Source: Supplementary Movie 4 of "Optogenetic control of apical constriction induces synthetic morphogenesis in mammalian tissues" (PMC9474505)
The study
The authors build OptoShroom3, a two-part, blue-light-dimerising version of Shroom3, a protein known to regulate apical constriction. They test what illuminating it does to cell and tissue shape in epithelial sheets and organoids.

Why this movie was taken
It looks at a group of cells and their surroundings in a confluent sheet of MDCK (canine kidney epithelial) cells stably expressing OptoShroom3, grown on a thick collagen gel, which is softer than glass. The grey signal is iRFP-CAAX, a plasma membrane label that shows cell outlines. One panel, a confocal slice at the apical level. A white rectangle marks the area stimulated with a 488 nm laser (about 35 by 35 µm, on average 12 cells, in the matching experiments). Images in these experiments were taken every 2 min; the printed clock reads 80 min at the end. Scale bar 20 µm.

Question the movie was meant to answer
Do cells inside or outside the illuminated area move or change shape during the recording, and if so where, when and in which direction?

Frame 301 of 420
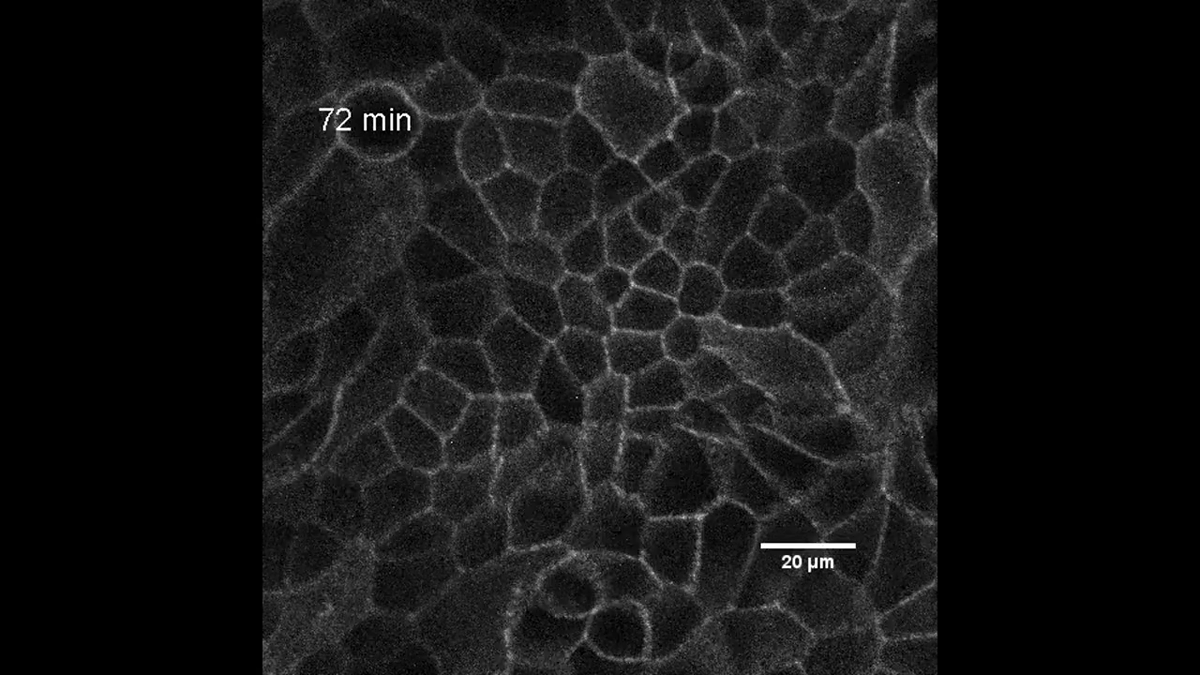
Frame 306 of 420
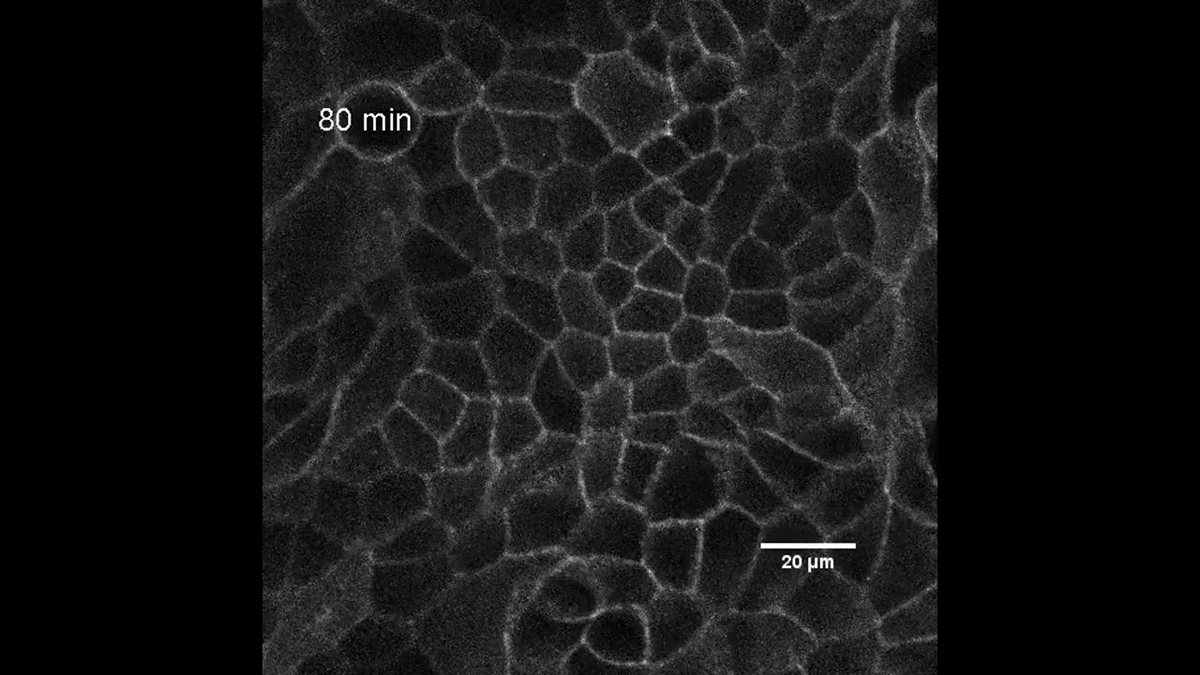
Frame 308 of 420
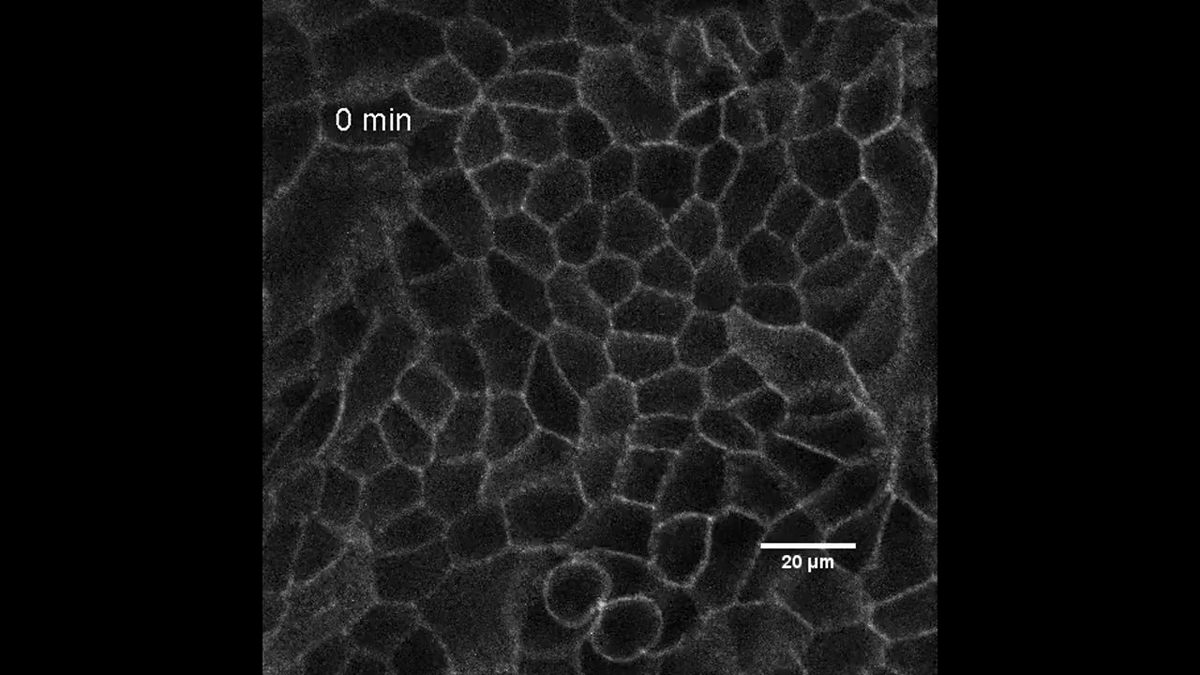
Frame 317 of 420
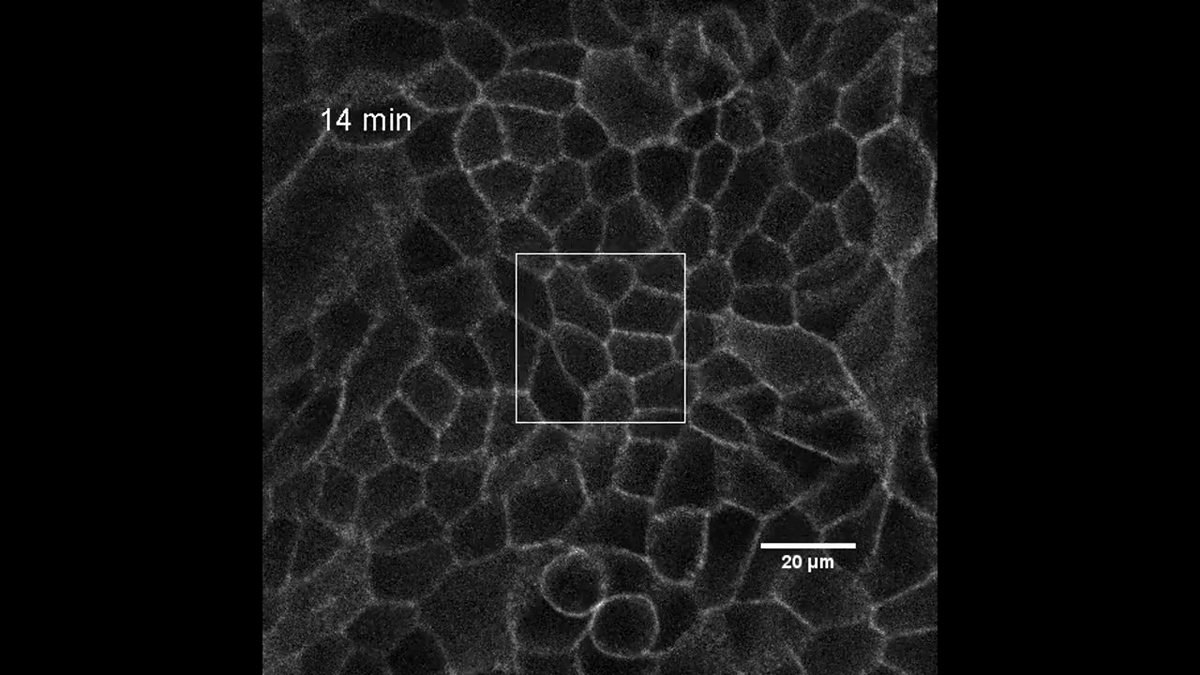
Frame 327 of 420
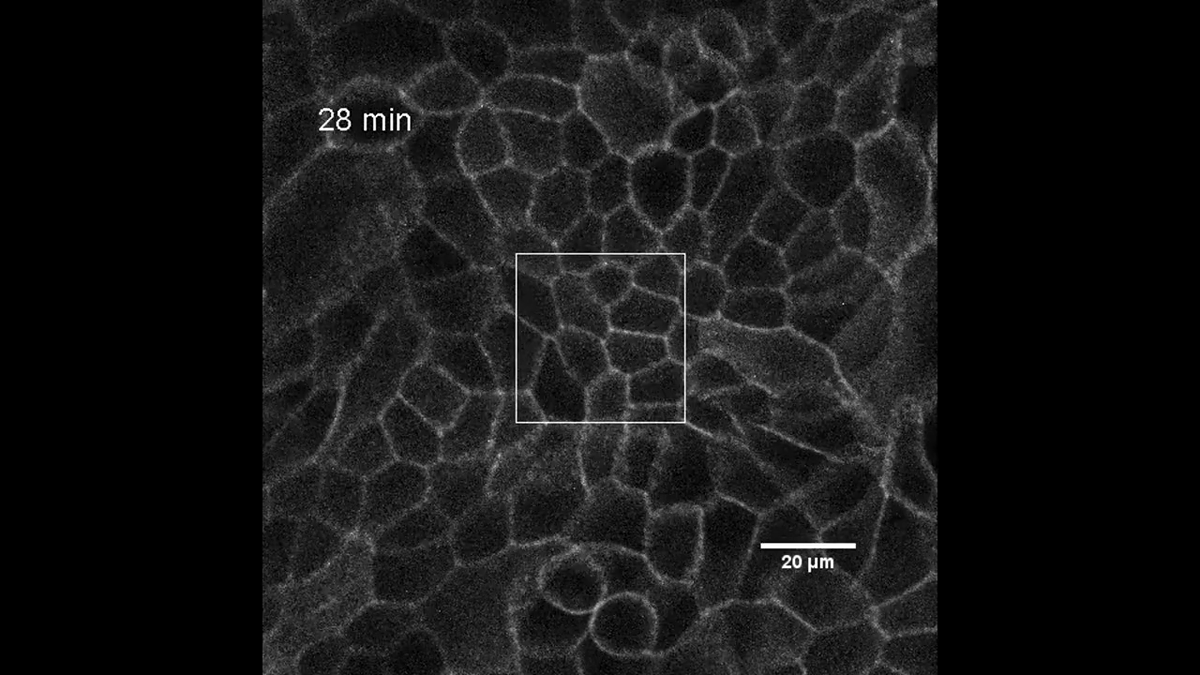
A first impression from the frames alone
Residual shape after light-off is directional although the contraction was nearly uniform. Seen: during light the lit apices shorten in both directions. At 80 min their height is nearly back, but they remain about 10-15% narrower toward the broad neighbour, whose near end is still about 4 µm in. A simple decay of myosin activity should relax both axes together. Inference: the recovery force differs by direction, or cortex, junctions or collagen yielded along the axis of largest displacement. That would be a short-term mechanical memory with a direction the light itself did not set. The alternative is that 10 min was too short and the more compliant side returns more slowly.

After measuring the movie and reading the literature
Leftover narrowing mostly arose during light, not recovery
After an hour of light-driven squeezing, one patch of kidney cells sprang back by similar amounts in both directions, yet ten minutes later it was still narrow in one direction, mostly because it had already shrunk further that way while the light was on.

The tests that would decide this cannot be run: recovery stops ten minutes after light-off, and only one lit square on collagen is available. The closest available control, unlit patches of the same size, came out against a special effect: a third are as anisotropic by 80 min.

The reader saw lit cells that had regained their height but not their width, and inferred direction-dependent recovery from a nearly uniform contraction. The end state is real. Averaging three identical replays, I measured it by tissue tracking, checked on known stretches, and by segmenting ten lit cells. At 80 min the square is 8% narrower and 2% shorter; cells average 14% and 3%, and 9 of 10 are relatively narrowed. It is uneven: two of four quarter-blocks show it, one shows none and one the opposite.

The premise is not right. For the first quarter hour the patch average shrinks equally in both axes, though only 5 of 10 cells do so individually. Height then nearly stops while width keeps falling, to 84% against 89% at 68 min; late creep is larger in width in 8 of 10 cells. When the light goes off, cells gain 0.092 in log strain along each axis on average, and the width-height difference changes by less than 0.05 in 8 of 10. Thus most of the direction predates recovery. A small directional part of recovery remains possible: height regained slightly more in 4 of 4 blocks, and its fitted time constant is shorter.

The broad neighbour is not special. Tissue right, left and above returned by 43-50%, only the lower side by 94%, and total inward displacement is about 8 µm in each axis. Whether light caused the late creep is open: random tens drawn from 71 unlit cells rarely match it (0.16%), but neighbours move together, and 15% of unlit patches match it.

Nor is the residual shown to last. Both axes were still rising at the last frame. On glass, recovery after two hours took about 80 min with no shared direction in five cells; on collagen after 20 min pulses, two of three stripe regions came back within ten minutes and one kept a 4% deficit.

The paper plots slow creep and about half return, averaged radially (Fig. 3e); Supplementary Fig. 8 also averages over direction. Lasting shortening after prolonged optogenetic contraction is known for single junctions (PMC8061695). What is left is one patch in which late creep and residual share an axis. Elasticity, yielding and memory are untested.

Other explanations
1. Recovery force or yield differs by direction (the reader's). For: height recovered more in 4 of 4 blocks; fitted time constants 9.6±1.7 min (width) and 5.8±0.25 min (height), six points each; patch ln(W/H) moved from -0.057 to -0.070 after light-off. Against: cell-level recovery equal, 8 of 10 cells unchanged; displacement around the patch sums to about 8 µm in both x and y, so width was not the axis of largest displacement. A small contribution is possible; as main cause 0.12.
2. Ten minutes was too short. For: both axes still rising about 0.008 per 2 min; the assumed time constant moves the width plateau from -0.07 (6 min) to 0 (15 min); movie 3 needs about 80 min (Fig. 2e,k). Against: most movie 5 stripes recover in 10 min, after only 20 min of light. Explains incompleteness, not direction. 0.6, compatible with the main explanation.
3. Ordinary tissue heterogeneity or drift along that axis. For: 33% (total) and 15% (late phase) of unlit patches match; mixed directions among the four blocks. Against: random sets of ten from 71 unlit cells rarely match (1.8%, 0.16%), though spatial correlation makes this too lenient. 0.4 as the source of direction.
4. Measurement artefact: codec and flow bias excluded and segmentation agrees in sign. A change of focal plane cannot be fully excluded from one slice.

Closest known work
Nearest opened paper: PMC8061695 (review 'The plastic cell', passages). It describes optogenetic RhoA shortening of junctions in cultured cells with a minimum activation time for lasting shortening, links to E-cadherin endocytosis, and viscoelastic-plus-plastic recovery models. Same: a deformation that can outlast the contraction. Differs: single junctions, RhoA not Shroom3, no two-axis split of a patch. PMC9474505 (source, opened): same experiment; radially averaged creep and half-return plotted. Left as new: only that, in one patch, the late creep and the residual share one axis while the recovered strain is similar in both. PMC13507329 (model of optogenetically activated cell layers; abstract only): contracting viscoelastic solid on an elastic foundation. The primary papers behind the review were searched for, not found, not opened.

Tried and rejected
First flow run gave no output; repeated. Flow bias tested with imposed stretches: rejected. Broad neighbour's side as the least-returning side: rejected, left and top return as little. Two time constants: width fits slower, but six points cannot separate slow return from a lower plateau. Dominance of one cell: rejected by leave-one-out. Same directional residual in movies 3 and 5: not seen as a shared direction. Could not be run: recovery beyond 10 min, the other five collagen squares of Fig. 3 and a C450V mutant on collagen (not among the listed movies), beads or myosin.

